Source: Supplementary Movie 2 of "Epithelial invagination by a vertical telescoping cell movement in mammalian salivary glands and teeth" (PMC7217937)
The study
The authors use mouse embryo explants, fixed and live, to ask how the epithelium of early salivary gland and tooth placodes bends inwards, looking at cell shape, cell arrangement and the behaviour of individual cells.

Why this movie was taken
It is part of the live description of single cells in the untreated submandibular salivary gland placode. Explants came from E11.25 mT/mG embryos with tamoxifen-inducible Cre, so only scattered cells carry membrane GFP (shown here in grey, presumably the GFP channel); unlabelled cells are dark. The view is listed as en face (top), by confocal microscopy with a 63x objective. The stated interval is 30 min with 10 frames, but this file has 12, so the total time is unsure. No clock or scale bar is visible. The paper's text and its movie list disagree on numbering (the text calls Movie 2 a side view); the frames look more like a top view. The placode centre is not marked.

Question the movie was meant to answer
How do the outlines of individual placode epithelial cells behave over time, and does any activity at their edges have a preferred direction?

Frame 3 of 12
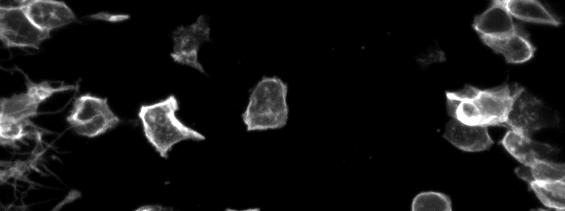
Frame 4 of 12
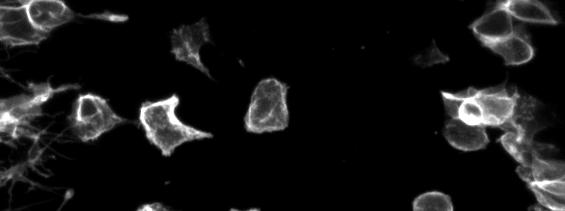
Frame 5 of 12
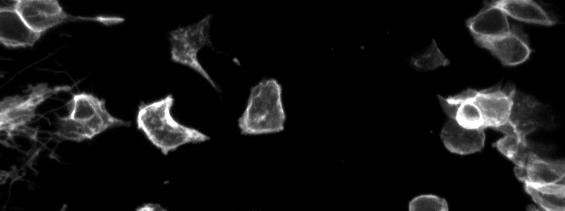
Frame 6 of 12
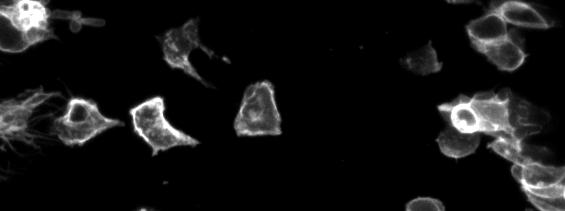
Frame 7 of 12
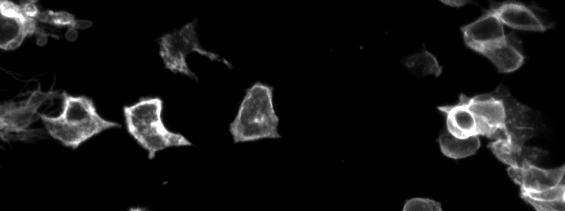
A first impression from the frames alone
Ring-shaped cell keeps enlarging around a dark interior, beside a dim crescent. Frames: a small bright ring within the cluster encloses a dark interior that grows through most intervals until about frame 11, then levels off, while the rim stays smooth and intact. A dimmer crescent lies against it inside the same outline. No division is visible. Established: cells can round up, swell a vacuole, or wrap a neighbour as in entosis or engulfment. Inference: hours of slow growth, if the 30 min interval holds, fits poorly with ordinary mitotic rounding. It could be a labelled cell wrapping an unlabelled one, a growing vacuole, or a dome-shaped cell whose wider level slides into the section. The first would be a new kind of cell interaction for this placode.

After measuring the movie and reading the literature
Bright ring-shaped cell opens around a dark hole
One labelled cell in a mouse salivary placode changed over 12 frames from a small hazy ring to a larger ring with a black, off-centre hole, but this single view cannot say whether a space grew inside it, it wrapped a neighbour, or a dome-shaped cell crossed the imaged level.

What could not be tested comes first: there is no z-stack at the ring, no tdTomato channel and no nuclear marker, and Movie 1 could not be registered to this movie. The cause is therefore open.

The ring itself is seen. It is 1 of 5 hollow outlines measured, and the only one that both enlarges and darkens. In the labelled cluster a bright loop widens from about 19 px across to 28-30 px, and its half-maximum hole grows about threefold from frame 2 to frame 12, peaking at frame 11. Its interior falls from about 115 grey levels to 15 inside a nearly saturated rim. So it is not a dark hole that merely enlarges: a hazy small loop becomes a clear black one. From about frame 7 it resembles a signet ring, with an eccentric hole and a grey crescent.

A hazy loop that clears as it widens is what a section gives on leaving the cap of a dome. It is also what a space gives on outgrowing the axial blur. Movie 1 shows that cells shift unevenly in depth: the tops of the two arrowed cells move 27 and 10 px. It also shows one cell whose grey mound becomes a hollow dome over a body of nearly constant depth. Layout resembles the ring and its bright neighbour, but the distance to cell 2 differs about 1.26-fold, so I do not claim identity or an independent repeat.

Several measurements go against simple sliding. The ring needs about 12 px of movement (inference), but the Movie 1 cell's floor moves only about 6 px and its bottom none. The tops sink, which should shrink a hole near an apical cap, as in the left cell. One cell near the ring shrinks, and the dim cell touching it shows no trend. A dome that really bulges upward would avoid this, but that is untested.

The paper reports apical protrusions in isolated cells; Fig. 3d-e crops leave out both the ring and the dome cell. Fig. 4 and Supplementary Figs 2-4 do not show it. The nearest work read is PMC9816111: entosis-like GFP rings in Pals1-mutant cortex, none in controls. Signet-ring vacuoles are known in endothelium (PMC9944300), and rounder apical cells in tooth placodes (PMC4784948). What is left is one unexplained cell.

I put a dome crossing the plane at 42% (movement alone 25%, real bulging 17%), a vacuole or inward bleb at 25%, and wrapping of an unlabelled neighbour at 20%. The tdTomato channel would decide: red membrane inside the hole means a second cell.

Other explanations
(1) Growing vacuole, inverse bleb or fluid-filled space in one labelled cell, about 25%. For: smooth membrane-bounded eccentric hole, signet-ring shape, slow growth, and no matching growth in the 4 other outlines. Against: no fluid or lysosomal marker; blackening is equally expected from sectioning; area falls at frame 12. (2) Labelled cell wrapping an unlabelled neighbour or corpse (entosis-like or engulfment), about 20%. For: an unlabelled cell would be black in GFP; hole is membrane-bounded; the Movie 1 cell is cup-shaped on top. Against: no entry event, no red channel, no nucleus; 5-7 um is small for a whole cell; the Movie 1 dome has its own labelled roof. (3) Dying or stressed cell, or large bleb, about 6%: rounded beads appear at upper left from frame 6, but the rim stays intact. (4) Mitotic rounding, about 4%: no division over 12 frames, several hours if 30 min holds. (5) Pure display or drift artefact, about 3%: saturation cannot make the 115 to 15 fall in the core, and the contour was recentred in each frame.

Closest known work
Nearest, passages read: PMC9816111. The mTmG reporter in en face mouse cortex explants shows GFP-membrane-encircled nuclei, entosis-like, in 45% of PALS1-deficient mitotic cells and none in controls. Same: ring seen by membrane GFP. Differs: mutant brain, mitotic cells, nuclei confirmed. PMC4784948 (passages read): same mosaic method in molar placode; central cells emerge apically in a rounder shape. Differs: no dark-centred enlarging ring in the passages read. PMC9944300 (passages read): giant vacuoles as inverse blebs give a signet-ring shape. Differs: endothelium under pressure. PMC7217937 (source, opened): protrusions, not rings. PMC11390485 (not opened, search opening only): dead-cell clearance by hair follicle stem cells. Left as new: one enlarging, darkening ring outline in an untreated salivary placode, cause unknown.

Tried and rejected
Registering Movie 1 to this movie by intensity profiles with free scale and offset: correlations of about 0.4-0.7 with inconsistent frames and offsets, rejected. Treating the Movie 1 dome cell as the ring: similar layout, but distances disagree about 1.26-fold, so not claimed. Uniform focus change across the field: not supported, since the other 4 hollow outlines do not follow the ring. My earlier reading that the Movie 1 sinking supports a slide at the ring was too strong: size and direction on the ring's side do not fit. A fixed threshold (<90) finds no hole before frame 7 because it mixes darkening with growth; replaced by rim and half-maximum measures. One script failed and was rerun. Searches in checks gave analogues only.

